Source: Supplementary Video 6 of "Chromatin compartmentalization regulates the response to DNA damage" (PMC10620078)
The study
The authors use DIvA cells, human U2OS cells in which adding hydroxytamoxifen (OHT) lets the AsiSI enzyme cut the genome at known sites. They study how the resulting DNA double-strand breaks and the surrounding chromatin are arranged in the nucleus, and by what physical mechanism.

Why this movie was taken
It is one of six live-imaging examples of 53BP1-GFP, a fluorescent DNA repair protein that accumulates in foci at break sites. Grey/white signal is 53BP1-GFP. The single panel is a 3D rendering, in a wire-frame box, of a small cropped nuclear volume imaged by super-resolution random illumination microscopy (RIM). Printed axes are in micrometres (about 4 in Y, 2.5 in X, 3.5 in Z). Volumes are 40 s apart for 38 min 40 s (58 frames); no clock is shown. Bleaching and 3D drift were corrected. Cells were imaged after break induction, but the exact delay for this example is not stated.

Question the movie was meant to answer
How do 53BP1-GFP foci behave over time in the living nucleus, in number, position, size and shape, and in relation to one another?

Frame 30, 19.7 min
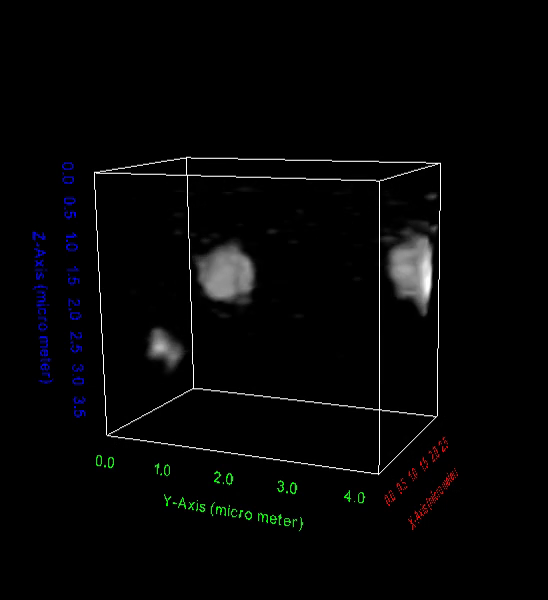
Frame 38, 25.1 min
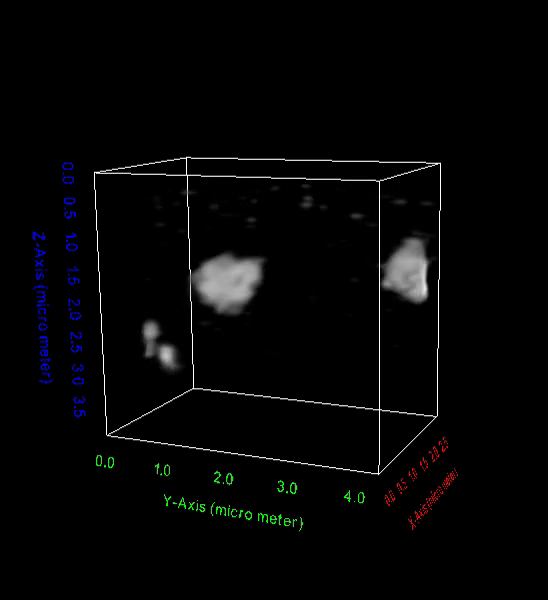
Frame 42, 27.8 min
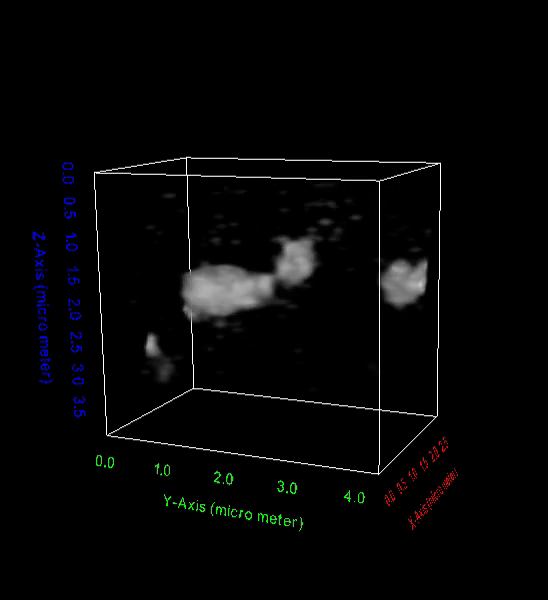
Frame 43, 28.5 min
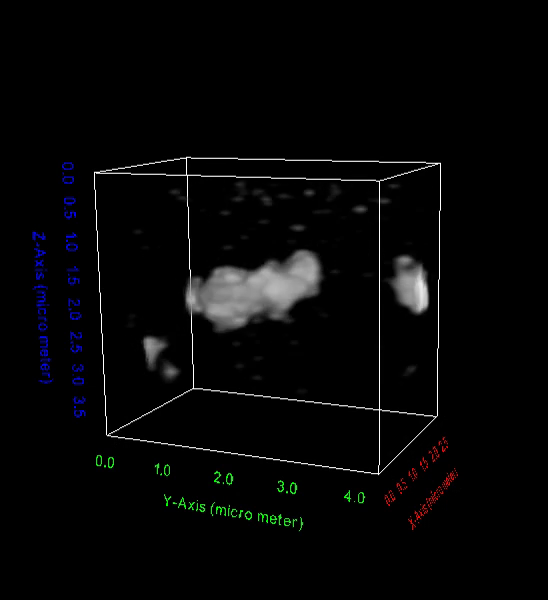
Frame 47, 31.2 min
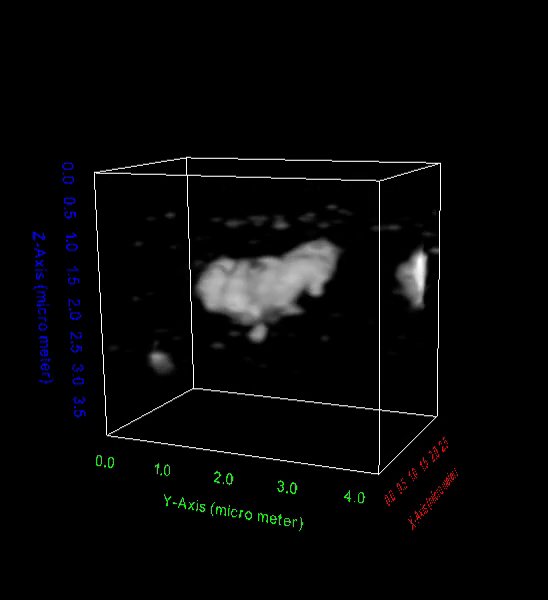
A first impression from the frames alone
The middle domain extends a lobe toward its partner before contact, and the partner moves more than the rest of the field. Seen: the middle domain is angular on this side at 25.1 min and has a pointed lobe aimed at the newcomer at 26.5, while a dark gap remains. It lengthens rather than simply shifting. The newcomer descends toward it by roughly 0.3 µm between 26.5 and 28.5 min (by eye), whereas the largest focus descends only about 0.1 µm, so not all of the approach is shared drift. Inference: contact may start with a flexible chromatin arm, or an invisible 53BP1-poor chromatin link may already connect the two and shorten. Partial entry of one continuous domain into the crop is the main rival.

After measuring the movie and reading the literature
Pre-contact lobe is real, approach is not shown
In one event a DNA-repair domain shows a pointed bulge facing a small newcomer in the two frames before they join, but their centres do not draw closer before contact and the newcomer's extra motion is within ordinary jitter; whether the bulge is real movement or a body coming into a cropped view cannot be settled from this movie.

The test that would decide the cause, uncropped volumes with depth and a DNA label, cannot be run here. What follows separates what is seen from what is inferred, for one event in one movie.

The question is whether one 53BP1 repair domain reaches toward a neighbour before they join, and whether the neighbour travels to meet it.

The lobe is seen. In both frames that show the pair apart, 39 and 40, the middle domain reaches 2.27 and 1.96 core radii toward the newcomer; no protrusion in the 18 frames before exceeded 1.81. However, it is longest in frame 39, the gap widens from about 10 to 17 px by frame 40, and the same side bulged in frames 32 and 34 before any newcomer was visible.

The approach is not seen. Centre distance before contact is flat, 72, 74, 73 and 76 px in frames 39-42. Bridging occurs in projection by frame 41 at six of seven thresholds. The newcomer does descend more than the right focus between frames 40 and 43 (27 against 9 px), but the core descends 14 px, and the largest excess comes after contact. Foci here shift relative to each other by 10-11 px (SD) over three frames, up to 26. Against my reading, distances after contact are shorter (62-65 px), but they rest on an unstable split.

The likeliest account is progressive appearance in a small crop (about 50%, inferred). The newcomer's peak goes from background to 143 of about 160 in one 40 s step, as the body's area rises by a quarter. The whole middle domain appeared from nothing at frame 18 and grew, while the right focus shrank at the crop edge. One newcomer in movie 3 appears near a crop wall. Against this, the newcomer's mean brightness and area rise over several frames, which in-place recruitment of 53BP1 would also give, and no clipped face is visible.

Other movies do not repeat the lobe: 0 of 2 clean joining events. In movies 2 and 5 there is none in the last separate frame, and the centres do converge. Movie 5 has transient bulges earlier, movie 3 a moderate one; movie 4 is confounded and movie 1 was not scored.

The paper reports slow fusions that rarely round up and plots aspect ratio over time; pre-contact lobes are not discussed in what I read. Shape-changing amorphous 53BP1 foci are published. A flexible arm or hidden link is untested and not required.

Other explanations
1. In-place growth of two neighbouring domains by 53BP1 recruitment until their rims meet (about 25%). For: flat centre distance, areas rising over several frames. Against: the peak brightness arrives within one 40 s step, and the whole middle domain also came from nothing.
2. Random shape fluctuation of an amorphous domain that happened to face the neighbour (about 15%). For: bulges point in many directions in frames 21-38, and on this side in 32 and 34; transient bulges also occur in movie 5. Against: frames 39 and 40 exceed all 18 earlier frames.
3. A flexible chromatin arm, or an invisible link that shortens (about 8%). For: the largest lobe seen, aimed within about 15 degrees of the newcomer; shorter distance after contact, if the split is trusted. Against: no approach before contact, gap widens in frames 39-40, outer edge recedes, no DNA label, lobe absent in the last separate frame in 2 of 2 clean events elsewhere.
4. Shared drift alone (about 2%). It explains the 41-42 descent (8-10 px for core, right focus and newcomer), not the lobe.

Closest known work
Nearest opened: PMC10620078 (source, passages and two figures). Same: these movies; slow, non-round fusion of 53BP1 foci. Differs: scores shape during and after fusion, not before contact.
PMC12461648 (opened, passages). Same: live super-resolution of amorphous, shape-changing, mobile 53BP1 foci against compact stationary ones. Differs: unperturbed and aphidicolin-released cells; no direction toward a partner in the passages read.
PMC10104780 (opened, passages). Same: mobility and clustering of breaks, ARP2/3-dependent. Differs: Hi-C and translocations; no lobes in the passages read.
PMC8766474 (opened; no match for fusion terms). PMC8613291 (abstract only): chromatin network retards nucleolar coalescence in a model.
Left as new: only a single lobe, in one event, facing a neighbour before contact, without a repeat.

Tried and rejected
Watershed tracking of the newcomer was unstable after frame 42 (the split jumps at frame 43), so approach was judged only on frames 39-42. Component tracking with the wire frame left in merged objects in movies 3-5; repeated after wire removal; movie 4 stayed confounded. A faint precursor at the newcomer's site in frames 29-38 was sought: isolated specks only, at most 27, against 30 at the control site; the same measurement detects the newcomer in frame 39. Depth could not be recovered from one projection, so entry through a crop face was not tested directly.

